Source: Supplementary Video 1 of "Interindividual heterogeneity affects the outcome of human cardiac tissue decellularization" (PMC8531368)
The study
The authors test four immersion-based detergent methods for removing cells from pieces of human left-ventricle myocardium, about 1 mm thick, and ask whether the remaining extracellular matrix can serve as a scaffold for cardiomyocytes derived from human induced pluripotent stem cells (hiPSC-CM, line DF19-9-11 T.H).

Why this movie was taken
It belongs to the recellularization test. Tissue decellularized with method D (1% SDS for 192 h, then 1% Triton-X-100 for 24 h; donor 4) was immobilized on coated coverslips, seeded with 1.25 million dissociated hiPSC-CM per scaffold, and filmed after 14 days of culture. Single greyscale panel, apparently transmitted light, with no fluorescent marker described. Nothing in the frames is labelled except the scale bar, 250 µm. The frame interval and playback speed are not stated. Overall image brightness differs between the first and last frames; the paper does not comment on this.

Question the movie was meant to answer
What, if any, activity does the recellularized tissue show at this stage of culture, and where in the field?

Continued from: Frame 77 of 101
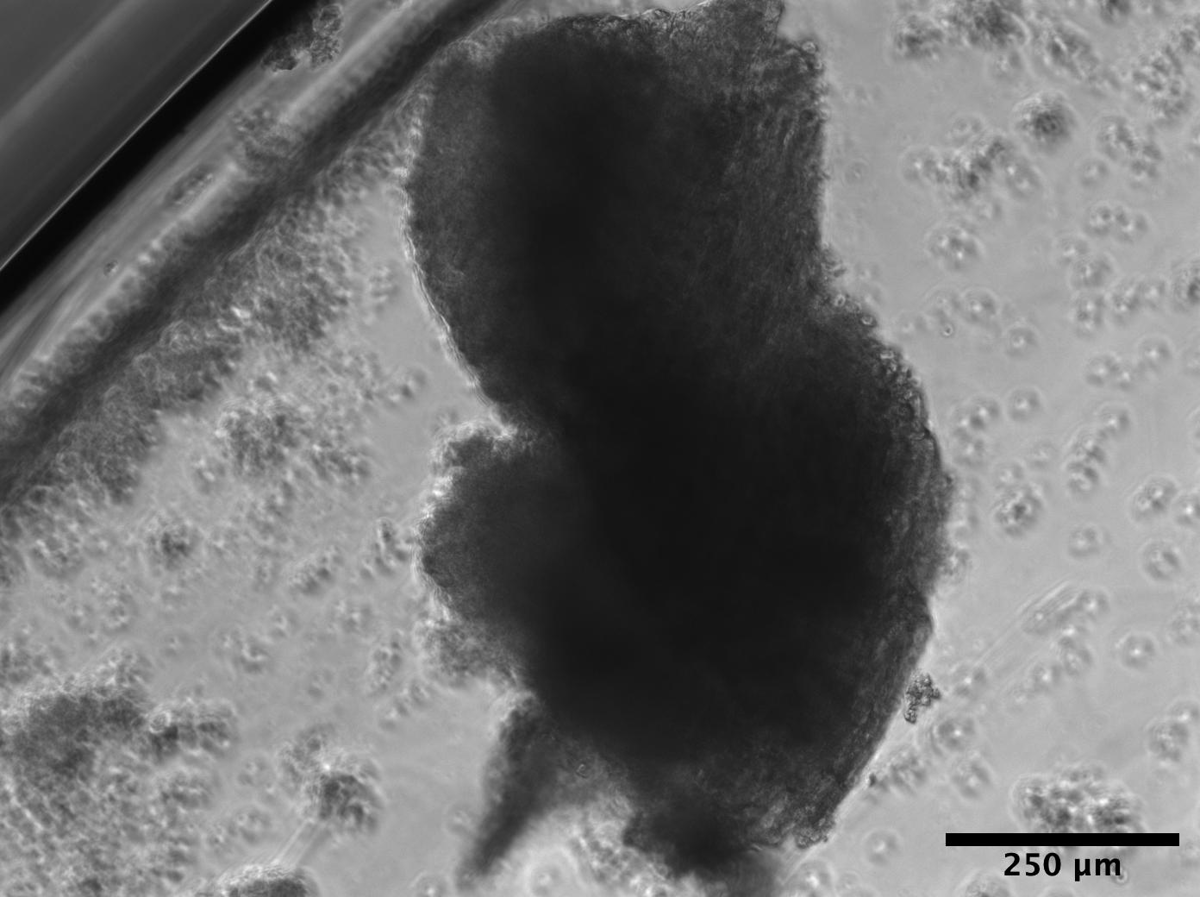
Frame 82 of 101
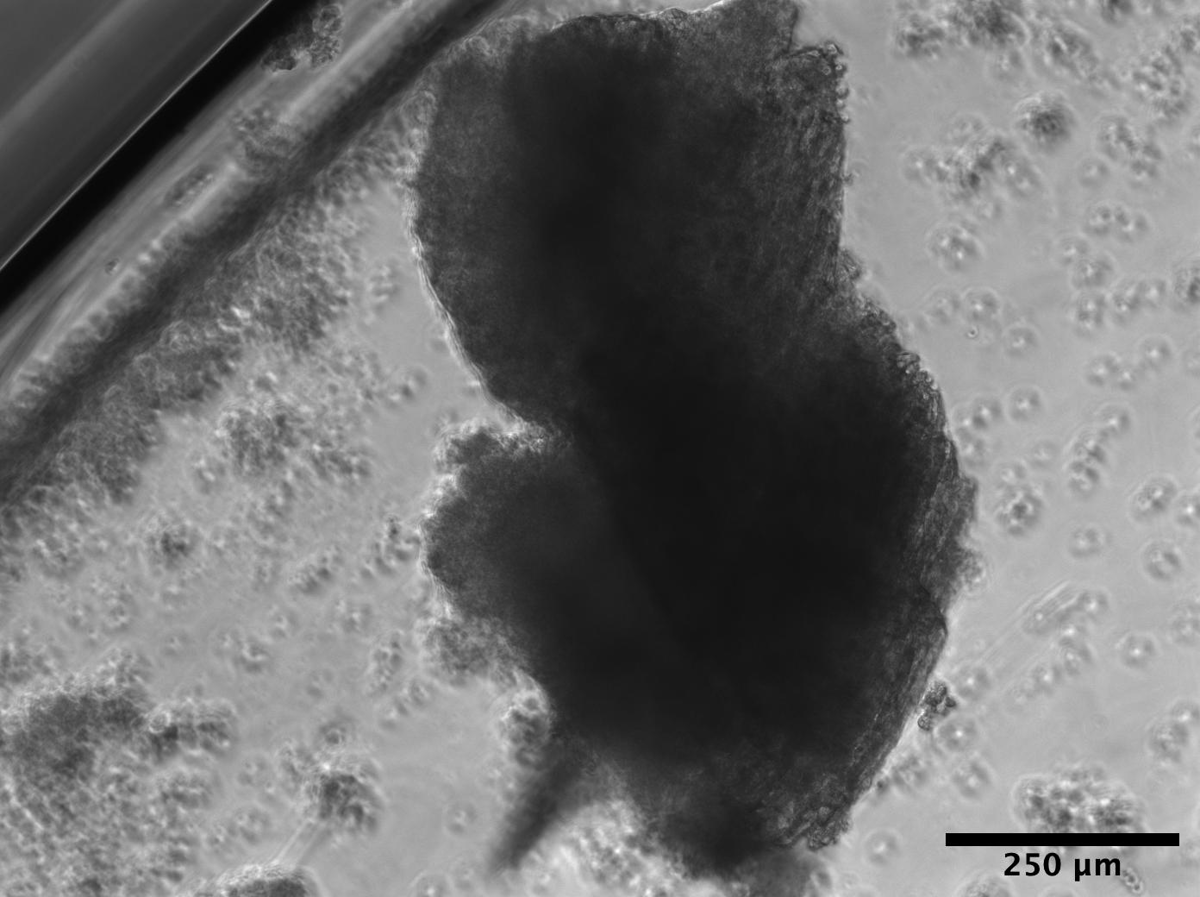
The recellularized tissue relaxes from its fifth twitch and settles close to rest, with no extra beat interrupting the recovery. The free flank recoils about another 17–26 µm, mostly in the first three frame steps, then slows to about 2 µm per step. This nearly closes the gap left in the previous note and repeats the fast-then-slow return of the third beat. Falling calcium in the hiPSC-CM probably lets crossbridges detach, while the slowing fits a viscoelastic matrix losing its stored tension.

The upper lobe re-widens by about 3–4%, because its opposite margin follows by less than 10 µm. The stalk swings back about 30 µm, uncovering a small cell-like cluster at its base, and outlines along the free flank sharpen, so untilting again accompanies re-lengthening. Most loose cells stay in place.

The reproducible recovery suggests no build-up of residual tension after five beats. If the pacemaker holds its interval, the sixth stroke should come in about six or seven frames.

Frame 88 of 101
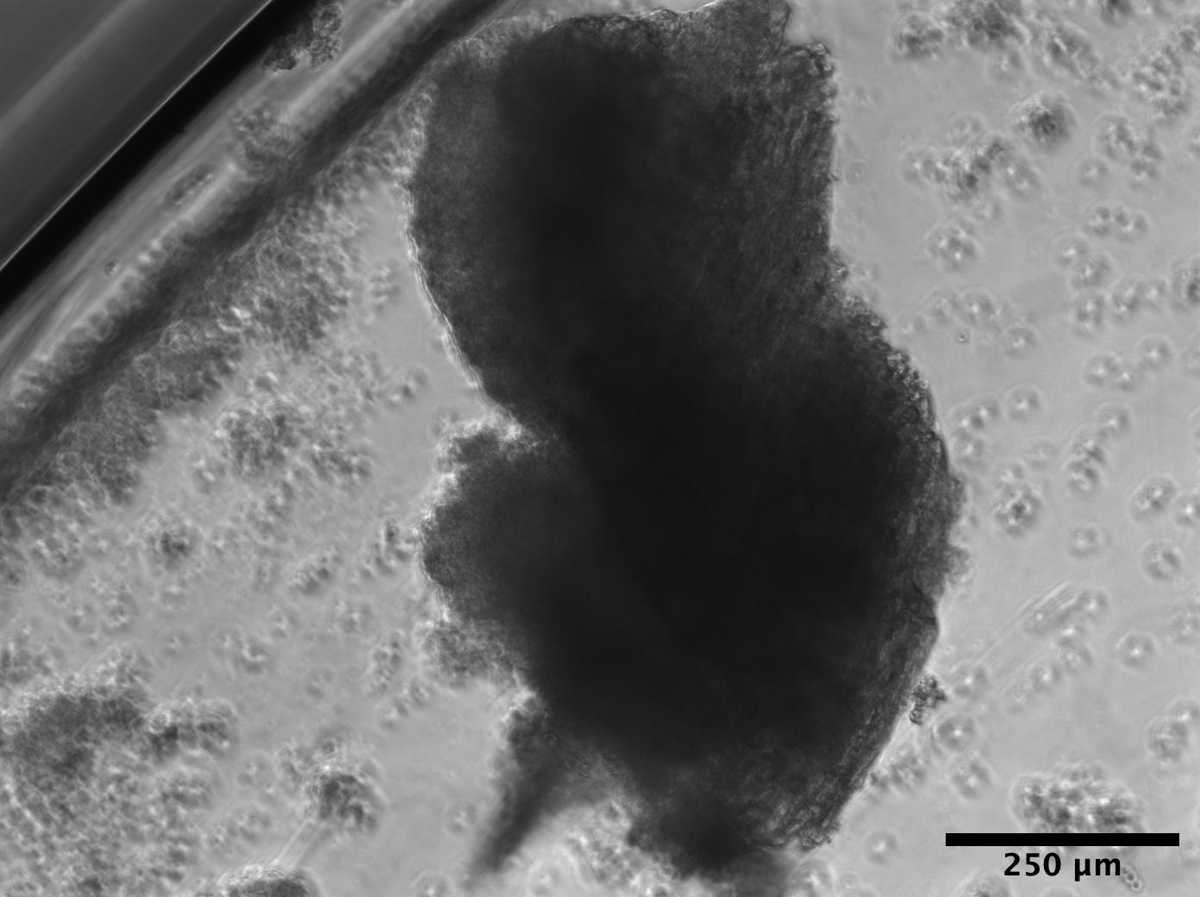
The recellularized tissue starts its sixth twitch on schedule, about 16 frames after the fifth, so the rhythm has held through every beat in view. The free flank is almost still until the last frame step, then moves inward by about 12–18 µm with its attached clump. The opposite margin shifts only about 5 µm, narrowing the upper lobe by 2–3%, while the stalk swings about 25 µm. Loose cells stay put, and the tiny body at the flank's waist again travels with the tissue.

The displacement is well short of a full excursion and of the fourth stroke at the same stage. This frame probably catches the hiPSC-CM early in shortening, with calcium still recruiting crossbridges. A beat interval slightly longer than 16 frames would make each onset fall a little later relative to the frames, although slower activation or a weaker beat could look the same. If force is still rising, the flank should move another 25–30 µm inward.

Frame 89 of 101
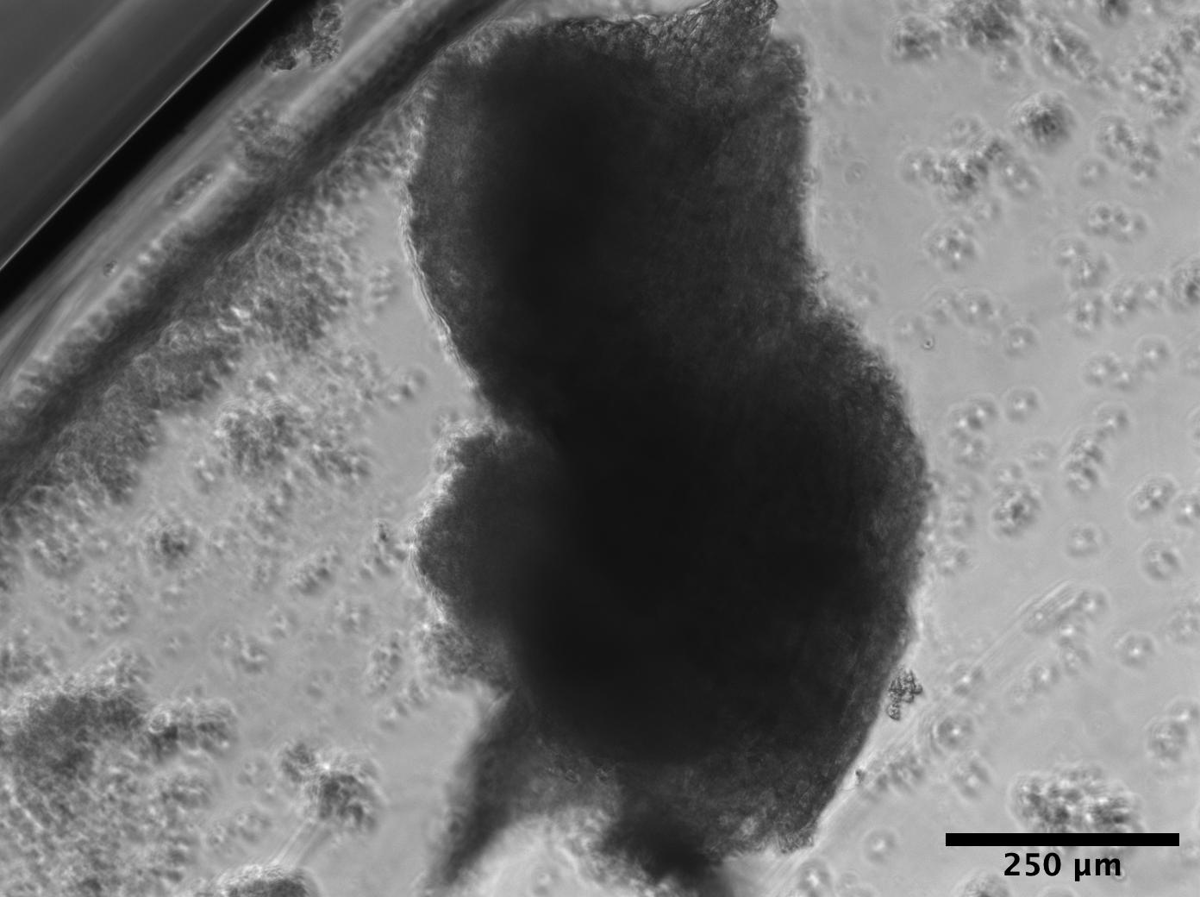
The recellularized tissue completes most of its sixth stroke in one frame step, so the previous frame did catch the hiPSC-CM early in shortening rather than in a weak beat. The free flank moves inward by another 30–40 µm, slightly more than predicted, bringing the two-step total to about 45–55 µm, a full excursion like earlier beats. Such speed argues against slowed activation and favours an onset that fell slightly later relative to the frames. Calcium release has probably now recruited crossbridges across most of the coupled population.

The upper lobe narrows by about 6% and the lower lobe by about 5%, because their opposite margins move less than 10 µm. The stalk swings about 45 µm, the flank's strands blur and cell-like outlines sharpen along the upper margin, so tilt again contributes to the narrowing. The attached clump and the tiny body at the waist follow inward while most loose cells stay put. Six full-sized strokes give no sign of fatigue; whether this one has peaked is not yet clear.

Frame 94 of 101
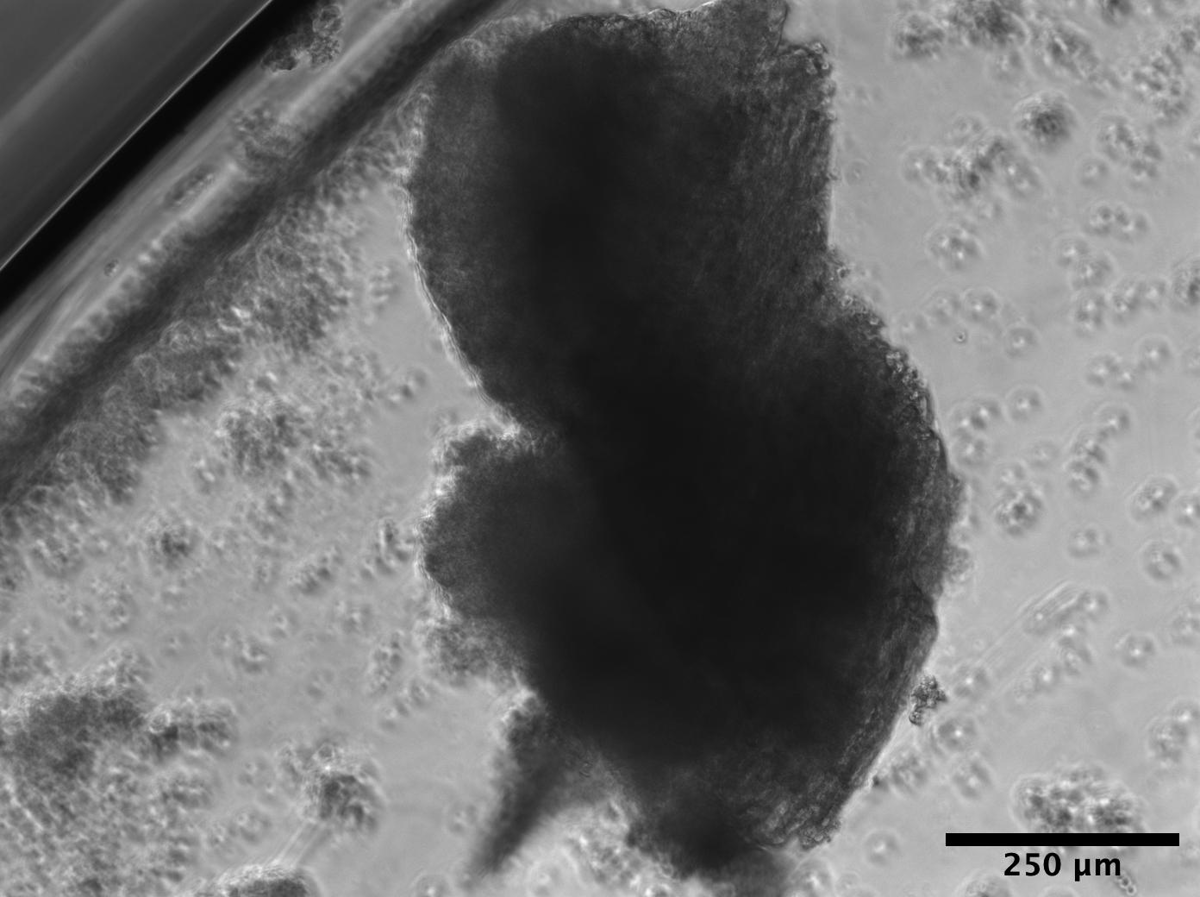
The recellularized tissue was close to peak in the previous note: it holds its sixth contraction and then relaxes most of the way. The free flank adds another 4–7 µm inward and stays within a few micrometres of that peak for about two frame steps, then recoils roughly 10 µm, 15 µm and 10 µm in the next three. That leaves it perhaps 12–22 µm short of rest, with the attached clump following by about 20 µm.

The upper lobe re-widens by about 6% and the lower by about 5%, because their opposite margins move less than 10 µm. As the stalk swings back and the flank's strands sharpen, untilting adds to this recoil.

The hold and accelerating release resemble earlier beats, and the peak is as large as any before, so in the hiPSC-CM calcium clearance and crossbridge detachment have probably not slowed. This supports the reading that the sixth onset fell later relative to the frames rather than that activation weakened. Most loose cells stay put, so the tissue itself is recoiling.

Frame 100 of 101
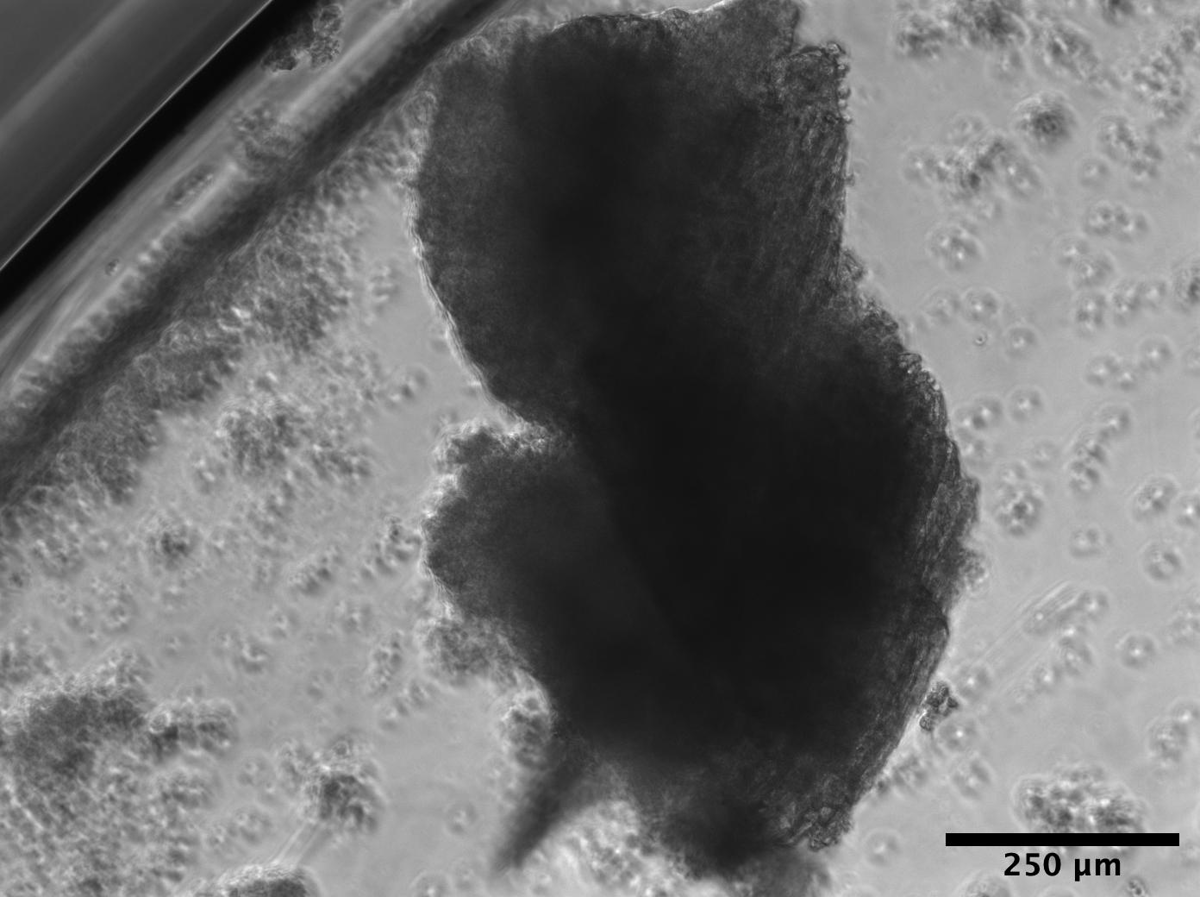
The recellularized tissue finishes relaxing from its sixth twitch and approaches rest. The free flank recoils about another 12–20 µm, mostly in the first three frame steps, then creeps by 1–2 µm per step. The opposite margins follow by less than 10 µm, so both lobes re-widen by about 2–3%, while the stalk swings outward about 27 µm and again uncovers the cell-like cluster at its base. This slowing return probably reflects the last crossbridges detaching as calcium falls in the hiPSC-CM, with the viscoelastic matrix losing its stored tension.

No extra beat interrupts recovery, and at roughly 16-frame spacing the seventh would fall after the movie ends. Six similar strokes therefore support regular beating of the seeded tissue as a coupled unit. Motion is greatest at the stalk and free flank, while most loose cells never visibly beat. The force-generating cells, pacemaker site and true beat rate remain unknown, because the core is opaque and the frame interval unstated.

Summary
The hiPSC-derived cardiomyocytes supply the force and pacing, while the decellularized ventricular matrix probably carries their pull and acts as a return spring. In frames 1–7 the tissue creeps outward to rest, matching the tail that later beats show at the same phase, so a beat probably ended just before the movie began. Six similar twitches follow, beginning at frames 8, 24, 40, 56, 72 and 88. The intervals are 16.0–16.2 frames, varying by about 1%, with a hint of lengthening. In each, the free flank moves inward by about 45–60 µm within two to three frames, stays near peak for about two, then recoils over five or more and creeps to rest. This asymmetry suits rapid calcium release and crossbridge recruitment, then slower calcium clearance and elastic recoil; neither calcium nor voltage was imaged. Mean peak displacement differs by only about 3% between beats, and the body returns to nearly the same outline (frames 51 and 100), so there is no sign of fatigue or residual shortening. The frame interval is unstated, so no rate in beats per minute can be given.

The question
The recellularized tissue contracts rhythmically. No stimulation is described and the authors' caption calls the beating spontaneous. Almost the whole body moves together: most at the lower stalk (about 75 µm), then the free flank, and least at the opposite margin (about 10–18 µm). Loose cells close to the body are nudged a few micrometres in step with it, and most of those farther away stay still. A floating clump beyond the stalk and a tiny body at the waist are swept tens of micrometres with each stroke, probably by displaced medium. No independent beating could be established among the loose cells. Rest and contraction compare best in frames 71 and 74. The movie answers clearly that there is activity and where displacement occurs. It answers only partly where force arises: the core is opaque, and passive tissue is dragged along. It cannot show how deeply cells entered the matrix.

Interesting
1. Uneven motion. The flank moves roughly three to five times as far as the opposite margin, and the body narrows by about 7–10% while tilting. This could mean firmer anchorage on one side or unevenly distributed cardiomyocytes. The asymmetry is certain, its cause is not. Calcium imaging, then sectioning and staining for troponin T, would help separate them.

2. Slow final relaxation. Recoil ends in a creep of about 2 µm per frame that keeps slowing. It could reflect slow calcium clearance in the cells or matrix viscosity. The tail is certain, recurring after every beat. Simultaneous calcium and displacement recording, and stretch-release of unseeded matrix, would test it.

3. Aligned strands at the free flank. They could be matrix fibres or cardiomyocytes guided along them, which might direct the pull. In decellularized pig myocardium seeded with rat cardiomyocytes, scaffold fibre direction changed peak twitch stress (PMC5004193). Here alignment is clear, identity is a guess, and the dominant motion runs across rather than along the strands. Imaging collagen by second-harmonic generation alongside α-actinin staining, plus local strain mapping, would show whether these cells contract along the fibres.

